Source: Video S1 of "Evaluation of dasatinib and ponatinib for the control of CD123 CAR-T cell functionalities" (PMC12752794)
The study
The authors make human donor T cells carrying a third-generation chimeric antigen receptor against CD123 (CAR123), and test in culture how two tyrosine kinase inhibitors affect what these cells do to leukaemia and endothelial cells.

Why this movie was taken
It is the no-inhibitor condition of a real-time cytotoxicity assay. CAL-1 cells, a human CD123-positive BPDCN leukaemia line, are co-cultured 1:1 with CAR123 in conditioned medium from an earlier CAR123/CAL-1 co-culture. CAL-1 cells are prelabelled with CellTracker Deep Red (red); Cytotox Green in the medium stains dead cells (green); overlap looks yellow. CAR123 cells do not receive the red label. Incucyte S3, 10x, single panel, one scan every 2 h for 48 h; clock printed from 0d 0h 0m to 2d 0h 0m. Scale bar 400 µm; field 1.75 x 1.29 mm.

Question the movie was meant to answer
Do the number, viability and arrangement of the labelled CAL-1 cells change during co-culture with CAR123, and if so, when and how?

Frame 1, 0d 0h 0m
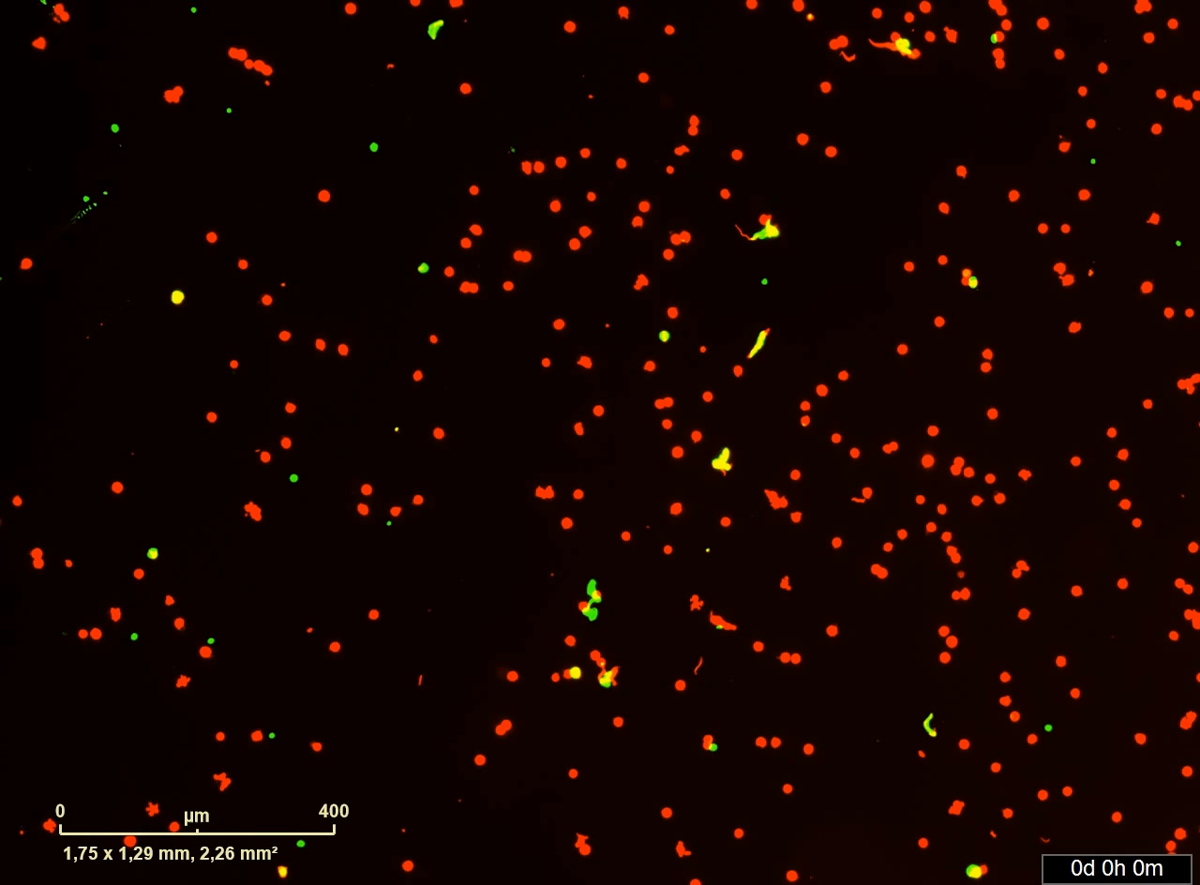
CAL-1 cells are still mostly intact and scattered at this first scan, so killing by CAR123 has barely registered. They are leukaemic cells of the plasmacytoid dendritic lineage that carry CD123, the IL-3 receptor alpha chain. When a CAR binds CD123, Src-family kinases such as Lck phosphorylate its CD3ζ tail. The T cell then releases perforin and granzymes and secretes cytokines. Dasatinib blocks those kinases, and this inhibitor-free culture shows what CAR123 does unrestrained. The conditioned medium probably adds cytokines from the earlier co-culture, which could alter either cell type.

A couple of hundred or more CAL-1 cells retain Deep Red and exclude Cytotox Green, a DNA dye that enters once the membrane fails. Most are round and single or in small groups, as expected of suspension cells, and are sparser on one side of the well. A few irregular or elongated labelled bodies may be deformed cells or small aggregates. A minority carry both dyes and were dead at the start, perhaps from handling or very early killing. Small Cytotox-only bodies may be dead T cells or debris. Living CAR123 cells are unlabelled, so their contacts with CAL-1 cannot be seen and must be inferred from target fate.

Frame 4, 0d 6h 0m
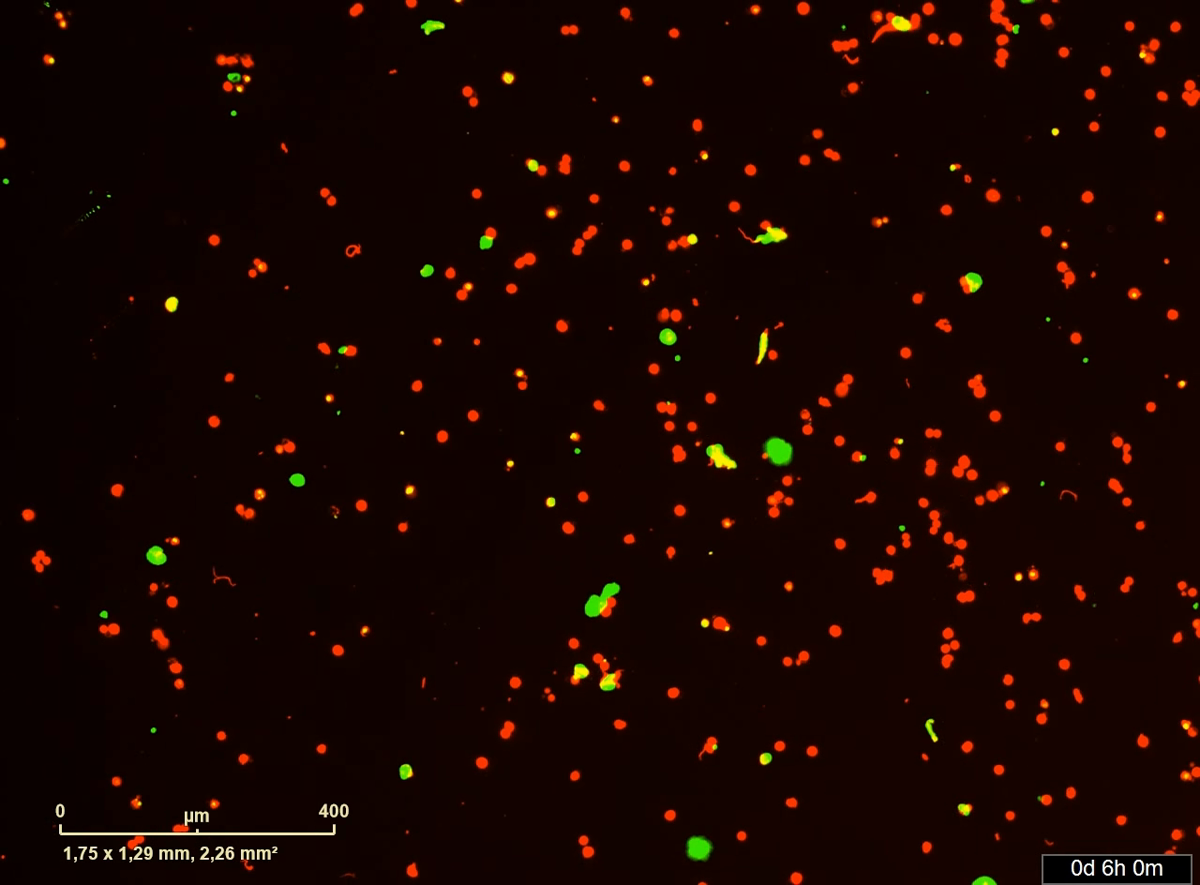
CAR123 cells have probably begun killing: a scattered minority of CAL-1 cells has lost membrane integrity, while most still exclude Cytotox Green. Few new double-positive cells are present at 2 h, but by 4 and 6 h they are dotted across the well. Many are shrunken, with a compact Cytotox-stained core inside residual Deep Red and sometimes small labelled fragments alongside. This suggests apoptosis with condensed chromatin, followed by membrane failure. Granzyme-driven death typically looks like this, and because the dye enters late, the lethal hits came earlier than the staining. Without visible T cells or a CAL-1-only control, spontaneous death remains possible for some.

A few Cytotox-only bodies, up to about 40 µm across, were present by 2 h and persist. They are probably decondensed DNA spreading from lysed cells, whose origin is uncertain. The elongated double-positive bodies barely change, consistent with old dead material. Surviving CAL-1 cells remain single or in small groups, without large clusters.

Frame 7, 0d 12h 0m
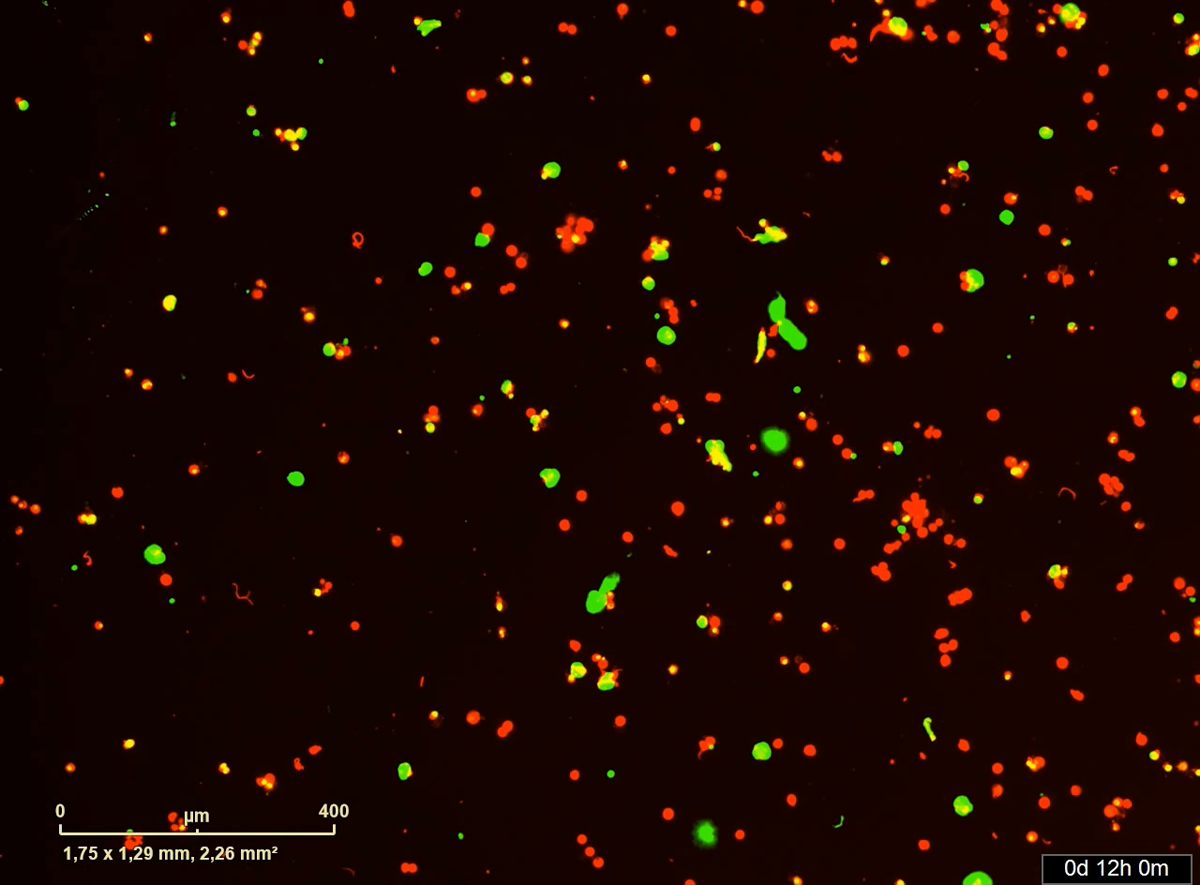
CAR123 killing has probably become more widespread, as CAL-1 cells continue to die asynchronously and intact singles thin out, most obviously on the sparser side of the well. New double-positive cells appear at each scan, many shrunken with a compact Cytotox-stained core. This staggered pattern fits T cells meeting targets one by one, perhaps serially, although spontaneous death is still not excluded. In several cells that were small and stained at 6 h, the Cytotox area has since swollen to about 25 µm. This supports the earlier reading that DNA decondenses and spreads after lysis.

Surviving CAL-1 cells also begin to cluster. Two loose neighbourhoods tighten from 8 to 12 h into clumps about 50 µm across, still mostly Cytotox-negative. Unlabelled activated CAR123 cells may be holding them together through LFA-1/ICAM-1 and CAR–CD123 contacts, but CAL-1 cells sticking to each other would look the same. A large Cytotox-only body, absent at 10 h, may be released DNA or debris that drifted in.

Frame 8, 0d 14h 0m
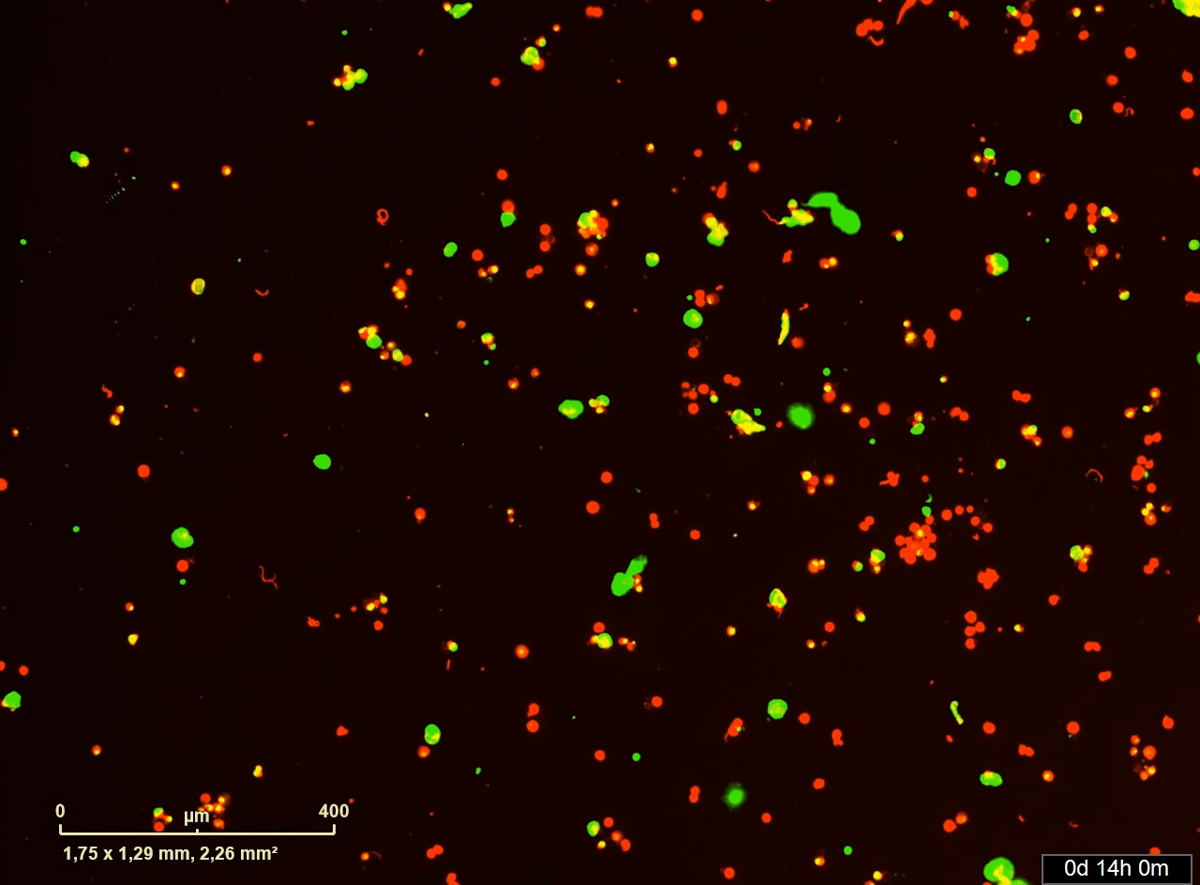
One CAL-1 clump has turned largely dead, probably partly by killing inside it and partly by collecting a cell that was already dead. Of the two clumps noted earlier, the one nearer the top of the well was almost entirely Cytotox-negative at 12 h, but much of it is now double-positive, with a broad Cytotox-stained area beside the labelled cells. A dead cell with a swollen Cytotox-stained halo about 25 µm wide, which lay about 90 µm from the clump, has gone, and a similar halo now sits in the clump. Several other labelled cells there have also gained stain, and two stained-core singles now lie just beside it, so CAR123 cells may be engaging neighbours in the clump as well.

The whole field, including a fixed mark on the well floor, jumps about 45 µm in this interval, so only motion beyond that is biological. By that measure the other clump has shifted by roughly 55 µm and enlarged, probably by merging with a nearby trio. It contains only a few Cytotox-positive spots, so clumping and death are not tightly coupled. Nearby, a short chain of live CAL-1 cells has drawn into a compact rosette. Adhesion to unseen T cells or among CAL-1 cells would fit both changes.

A large two-lobed Cytotox-only body has moved well beyond the field jump and changed shape, supporting loose released DNA or debris rather than an attached cell.

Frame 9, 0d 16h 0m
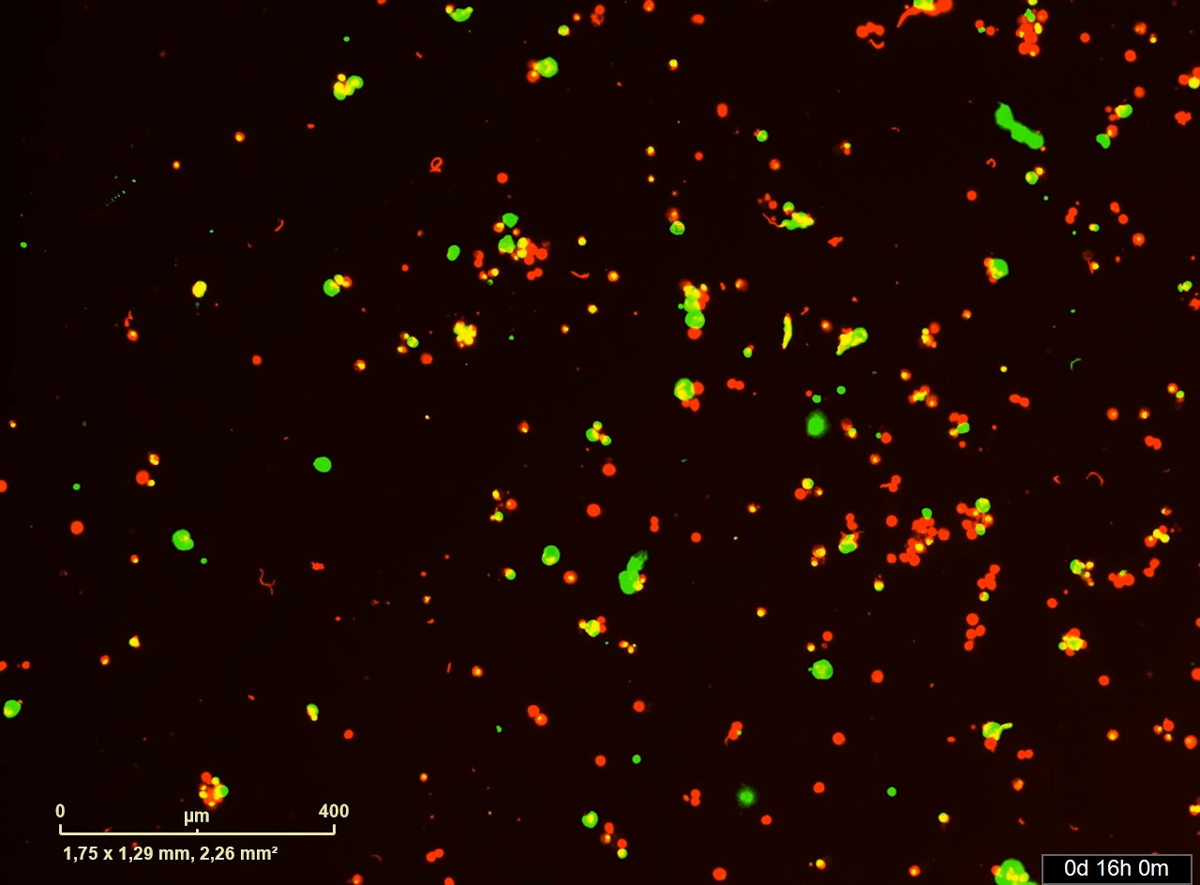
CAL-1 cells keep dying one by one while more of them gather into mixed aggregates of intact and dead cells. Near the top of the well, the partly dead clump has probably shifted and joined a neighbouring group, and nearby a Cytotox-positive cell now sits in a column of live and dead cells. The largest mostly live clump has loosened, however, with a second group forming beside it around a Cytotox-positive body. It gains only a few double-positive cells, so its contacts are evidently weak or being remodelled, and clumping alone still does not predict death.

Several large dead bodies appear to have moved roughly the same way, the two-lobed Cytotox-only one by about 270 µm, while others stayed put. This suggests passive drift of loose material. Drift could bring cells together, with sticky released DNA, CAL-1 adhesion or unseen CAR123 cells probably holding them, so not every aggregate need reflect T-cell engagement.

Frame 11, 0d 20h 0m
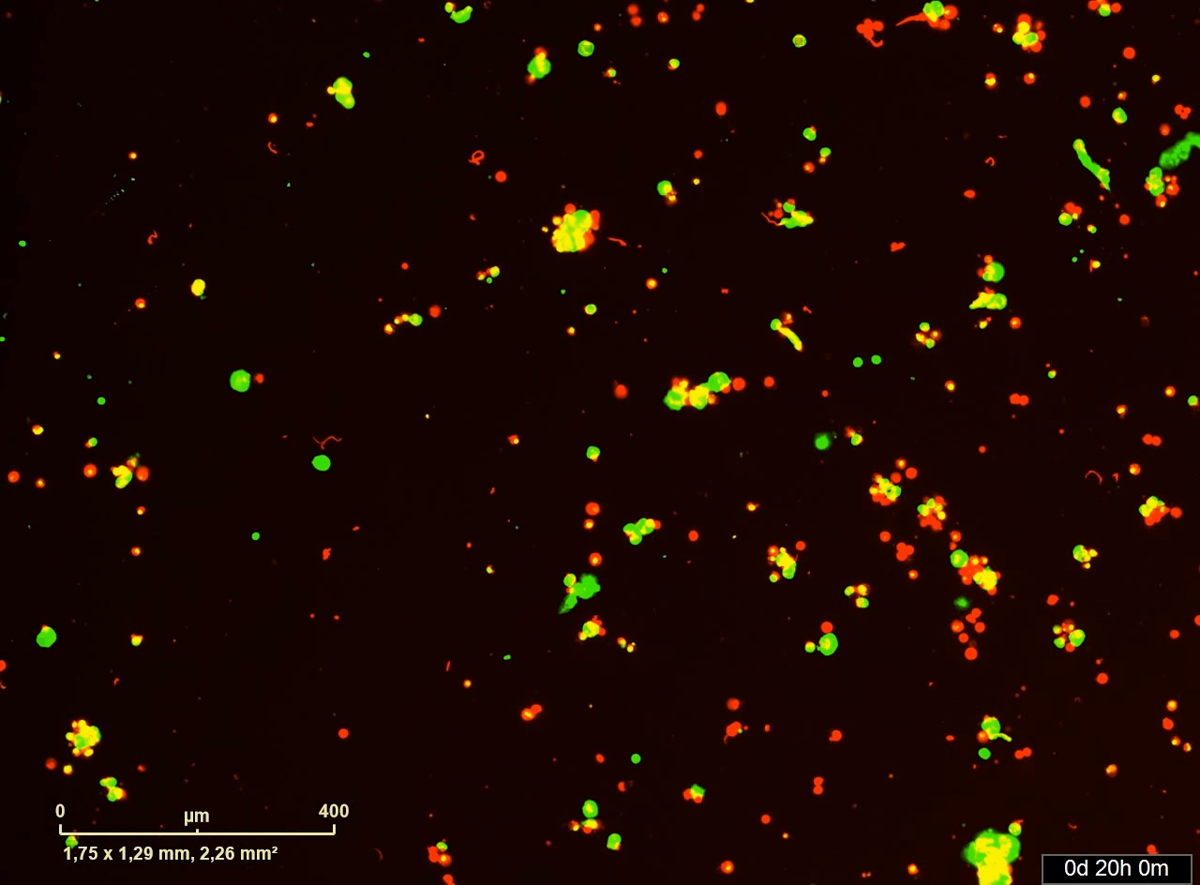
CAL-1 cells are now being gathered into compact aggregates made largely of dead cells, so death and clustering are more closely linked than they were at 16 h. Near the top of the well, the mixed group has become a mostly double-positive mass about 70 µm across by 18 h and packs tighter by 20 h, leaving a few intact cells at its edge. A small dead cluster nearby vanishes as this happens and was probably absorbed, so part of the rise comes from merging rather than new killing. The adjacent column rotates, then joins another dead-and-live group between 18 and 20 h.

The large live clump first links with its neighbours, then splits into smaller aggregates with double-positive centres and intact cells outside. Unseen CAR123 cells killing from within would fit, as would released DNA acting as glue. The Cytotox-only two-lobed body bends and drifts on, supporting loose, flexible material. Intact singles are fewer, but some have joined aggregates, so their loss overstates killing.

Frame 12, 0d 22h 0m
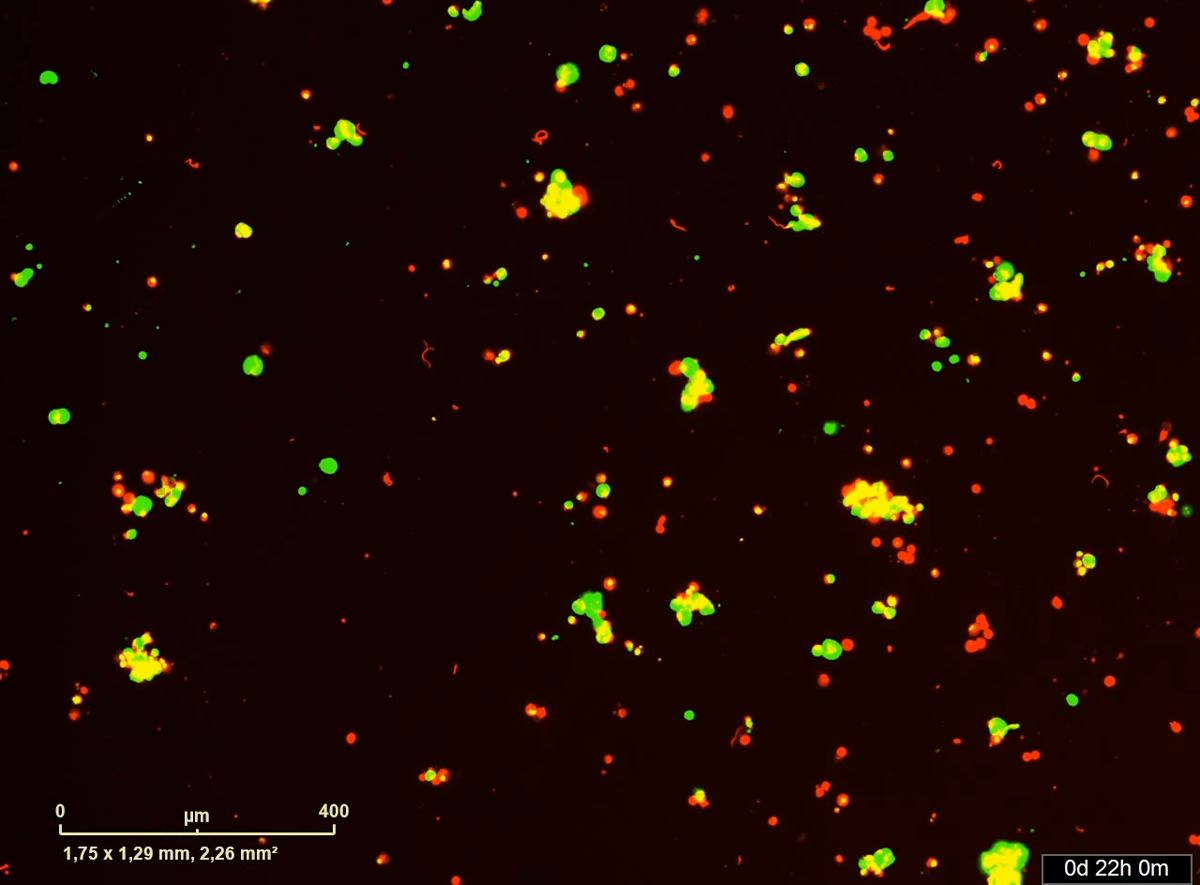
CAL-1 aggregates are now coalescing, so the split seen by 20 h was temporary. On the denser side of the well, at least two, and probably all three, of the dead-centred groups have joined into one mass about 120 µm across. It is mostly double-positive, with a few intact cells at its edge. Some of those intact cells may have died during the merger, but live and dead cells stacked in depth would also look double-positive.

Small groups of intact CAL-1 cells just beside this mass barely moved, so uniform drift does not explain the convergence well. Motile, unlabelled CAR123 cells may be pulling the groups together, with released DNA helping them stick, though local currents remain possible. Elsewhere, the linear mixed group folds into a compact body, and a Cytotox-only mass contacts a double-positive cluster.

Scattered singles still exclude Cytotox Green, so killing remains incomplete; over these 2 h, consolidation is clearer than new death.

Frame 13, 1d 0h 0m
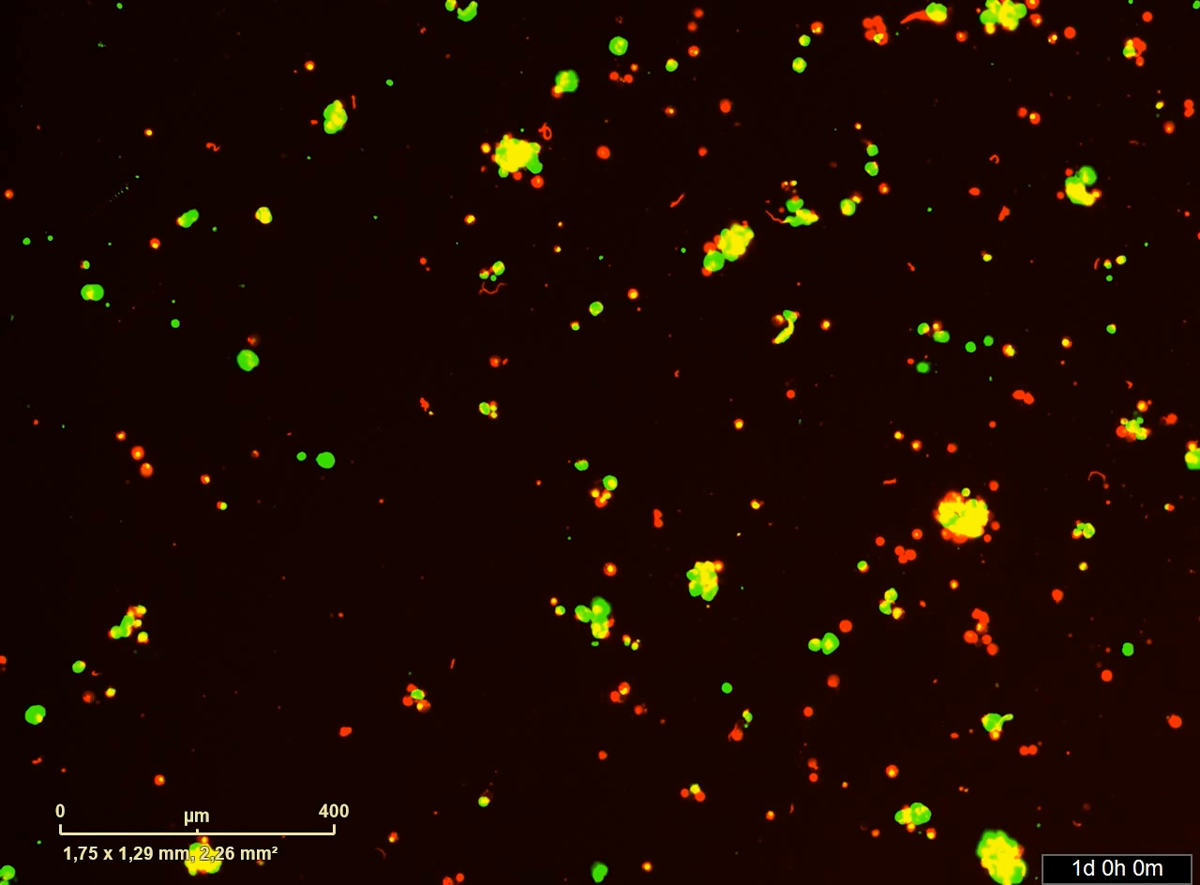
CAL-1 aggregates are now compacting and moving as whole bodies, while new death among the remaining cells is modest. The merged mass on the denser side has rounded up from about 115 µm long to about 80 µm across, around a mostly double-positive core with intact cells on its rim. It has also moved about 125 µm, yet the trio of intact cells beside it has hardly shifted. Dead cells cannot contract, so living cells are probably pulling the mass together: unlabelled CAR123 cells, intact CAL-1 cells or both. Loose material folding or settling could look similar.

Other large clumps appear to have moved 90 to 200 µm in different directions, although tracking across 2 h is uncertain. This weakens uniform drift further, but local currents acting on weakly attached masses remain possible.

A smaller clump also rounds up with extensive Cytotox staining. Scattered singles and small groups still exclude the dye, so CAR123 has not cleared the culture by 24 h.

